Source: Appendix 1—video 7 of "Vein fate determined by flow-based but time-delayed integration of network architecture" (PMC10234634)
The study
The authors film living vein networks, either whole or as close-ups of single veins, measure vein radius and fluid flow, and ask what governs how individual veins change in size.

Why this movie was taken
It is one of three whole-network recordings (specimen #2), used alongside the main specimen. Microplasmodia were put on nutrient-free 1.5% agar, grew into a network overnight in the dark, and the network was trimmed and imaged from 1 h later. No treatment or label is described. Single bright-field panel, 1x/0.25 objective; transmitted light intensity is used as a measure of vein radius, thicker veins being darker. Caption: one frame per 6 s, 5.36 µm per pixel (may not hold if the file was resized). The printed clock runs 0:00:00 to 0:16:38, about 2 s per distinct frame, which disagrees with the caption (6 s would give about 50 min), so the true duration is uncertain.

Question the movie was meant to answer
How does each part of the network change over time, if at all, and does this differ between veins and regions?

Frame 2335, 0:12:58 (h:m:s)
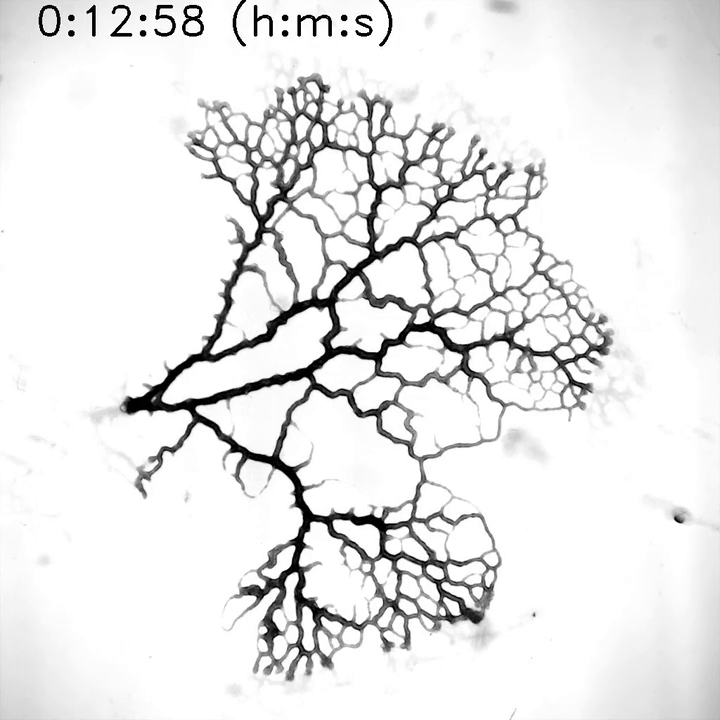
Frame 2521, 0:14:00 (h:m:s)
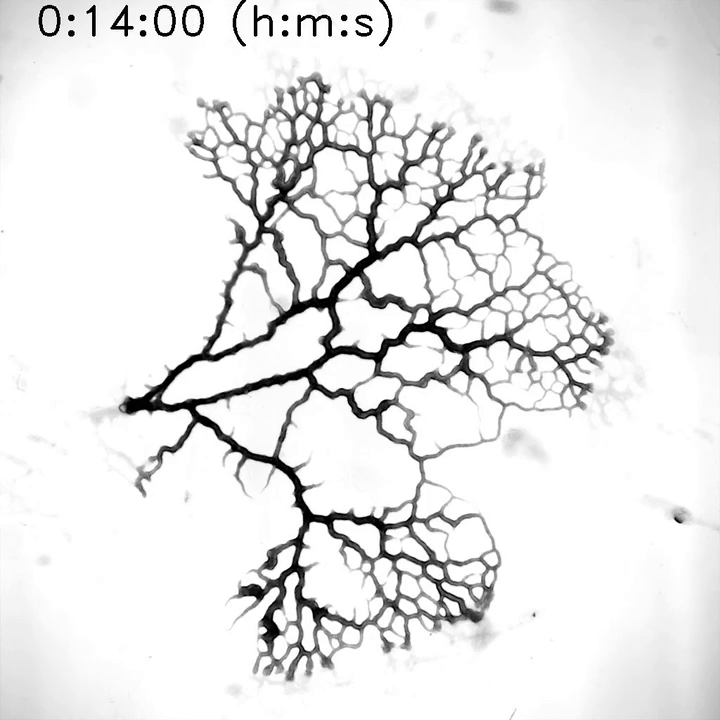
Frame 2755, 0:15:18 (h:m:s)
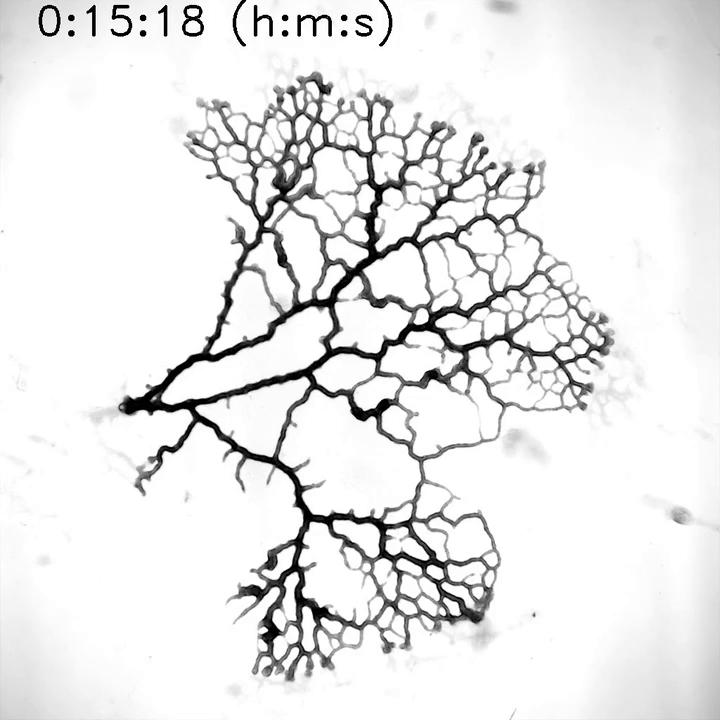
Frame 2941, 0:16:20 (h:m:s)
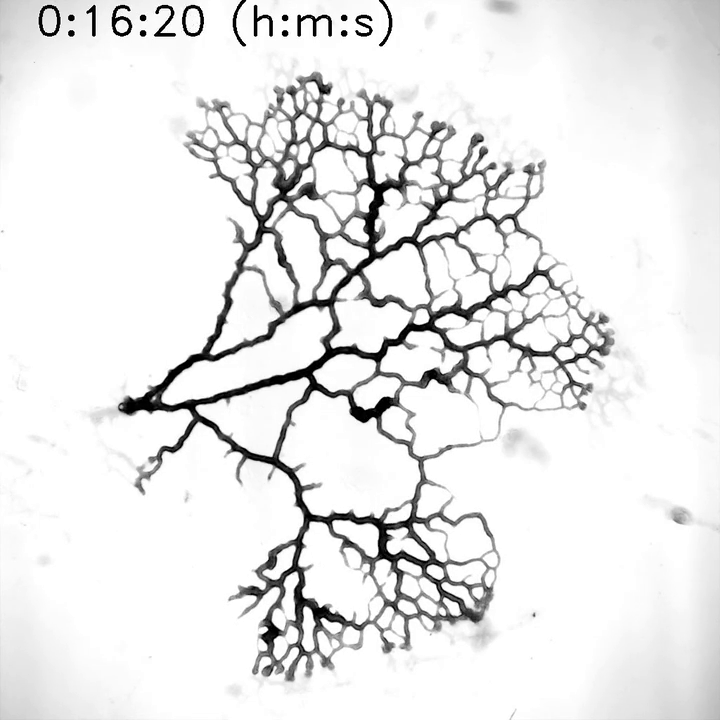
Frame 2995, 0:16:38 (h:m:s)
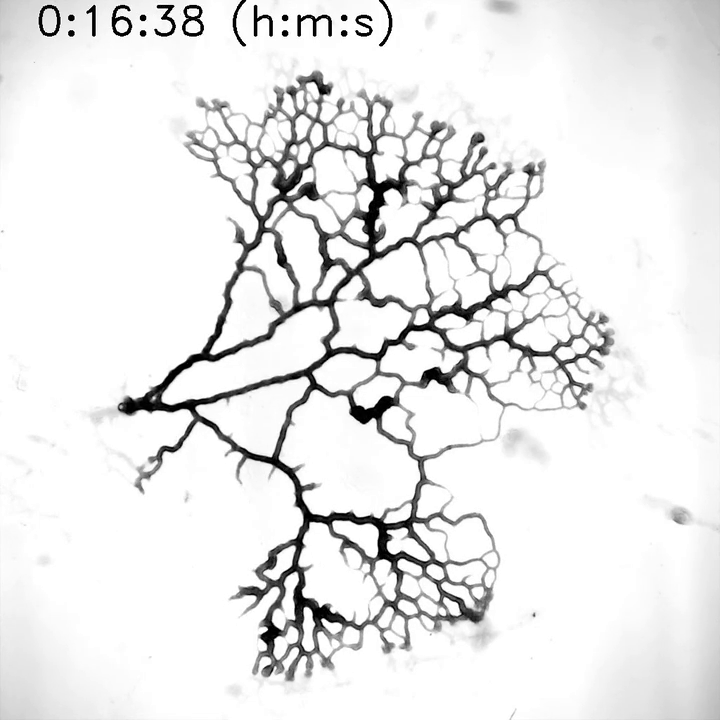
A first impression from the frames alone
A thick vein open at both ends balloons with no obvious collapsing neighbour. Seen: the branch is a smooth conduit until about frame 2652. It then darkens and becomes a lumpy column, much wider than before at 2995, while the upper trunk feeding it slims. Inference: unlike the chain lump, it is neither a dead end nor visibly beside a breaking root, so trapping by collapsed neighbours explains it poorly. It may be a local loss of cortical tone, a stalled stretch where opposing contraction waves meet, or a new endoplasm store. It is the best test between trapping and wall softening, and the movie ends while it is still growing.

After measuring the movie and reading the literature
A slime-mold vein swells step by step
One thick, still-connected vein in a slime-mold network filled more than it emptied over its last three contraction cycles and became about 1.7 times its usual width and lumpy; a trunk vein in one other specimen also bulged, to about 1.4 times, but in one long rise, and then mostly shrank back.

What is against the claim comes first. The stepwise filling seen here did not repeat in the one comparable trunk vein of specimen #1, and the cause cannot be tested without flow, wall or calcium data. I therefore claim a swelling event, with mechanism open.

Physarum pumps cytoplasm to and fro through contracting veins. In this movie one thick branch of the upper fan, with both main exits open, changed from a smooth conduit to a lumpy column. Its width averaged 7.1 px, never exceeded 8.5 px before frame 2451, passed that record at 2646 and ended at 12.4 px; two other thresholds agree within 10 frames. Drift and background are stable, and the published still shows the same lump.

Growth began at about 2410-2480, earlier than reported. In three late cycles of three, the branch gained about 380-400 darkness units and returned about 50-80. An equally large fill at 371-506 had been returned, so the new feature is poor return, though saturation may understate it. The Y-node and right arm swelled too, and the trunk slimmed only after its own swelling. Across the movie 10 of 92 segments exceeded their earlier maximum by over 20%, three of them in this system, while 49 fell below 0.9 times. Redistribution fits, but total darkness is too coarse to prove it.

The reader's argument against trapping is partly right. Main exits stayed open. A small right-hand loop had nearly gone by 1751, well before onset, and left a stub that later filled; another link only fluctuated, and a left link opened. Trapping alone is unlikely. The branch pulsed with its trunk throughout, against a stalled wave, but passive filling of a softened vein would look the same. Softening remains open.

In other specimens, one trunk vein in specimen #1 bulged from 8.3 to 11.6 px and fell back to 9-10 px, but it rose in one run over about 3.5 cycles. A second swelling there is the vein that the paper itself marks as stabilised in Figure 6A, so it adds no novelty. Specimen #3 showed peripheral lobes and no bulge in the movie or figure.

The source paper shows this lump unmarked and reports growth, regrowth and stabilisation of veins; in the passages read it does not describe a through-vein ballooning. What remains new is this branch's time course, its local form and its unequal cycles: one vein in one specimen. The next tests are particle tracking through such a branch, with actin or calcium imaging, and a fill/return analysis that is fixed before selecting the swelling veins.

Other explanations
1. Loss of cortical tone in this branch, about 20%. For: lumpy outline, open exits. Against: it still pulses with the proximal trunk (r 0.84, lag 0, frames 2401-2901; r 0.81 at 2001-2401). Not decisive: passive filling would also pulse in phase. 
2. Trapping by closed neighbours alone, about 10%. For: the right-hand side loop was near background from 1751 and undetectable at most times from 2501, leaving a stub that later filled. Against: it was almost gone well before onset; the mesh link to the distal trunk fluctuated (181 at 2451, 223, 196, 193, 238, 199, 208, then 220-238), so it did not clearly close before onset; the left link L2 opened (148 to 58). In specimen #1 a cross-vein had broken by frame 451, before that bulge; one case, no causal test. 
3. Delayed shear- or architecture-driven growth as in the source paper, about 12%. For: the paper reports 112 s mean delay in specimen #2 and a stabilised, growing loop vein in specimen #1. Untested: no shear measured here. Against: local lumps and side stubs filling. 
4. Stalled stretch between opposing waves, about 7%. For: the 'above' vein is offset (best lag -35 frames) and the right arm's lag changes from 40 to 5. Against: in phase with the trunk throughout; 2-3 cycles only. 
5. Imaging artefact, about 1%: three thresholds, stable background, and the published still agree.

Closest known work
PMC10234634 (source, opened) is nearest: same specimen and an unmarked still of the lump; reports mass redistribution, growth and later shrinkage of stable veins, growing dangling ends and one loop vein stabilised after neighbours vanish. Left as new: the time course of this branch, its local lumpy form with exits open, and its three unequal cycles. 
PMC7810851 (opened, keyword passages): vein thickness depends on substrate; no local swelling in those passages. 
PMC11528663 (opened, keywords): vein diameter under starvation and epinephrine; no match for swelling or dilation. 
PMC13635908 (opened, keywords): actin in feeding tubes and fans; no match. 
PMC6478327 (listing only): endoplasm flow in mesoplasmodia. 
Seven searches of titles and abstracts in open papers found no closer one; older Physarum work is poorly covered.

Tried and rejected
Straight-line side-link test missed the faint veins even at frame 1 and was replaced by a bottleneck test that finds them. First specimen #1 segments missed the veins, redone in a check. The all-segment screen in specimen #1 uses frames 1-450 as baseline and a mid-movie mask; several of its high ratios come from near-zero baselines or terminal lobes, so its 13 of 29 is not used as a swelling count. The up/down ratio is nearly circular. The claim that the ratchet generalises was tested in specimen #1 and dropped. The earlier statement that the mesh link faded before onset was dropped, because it fluctuates.

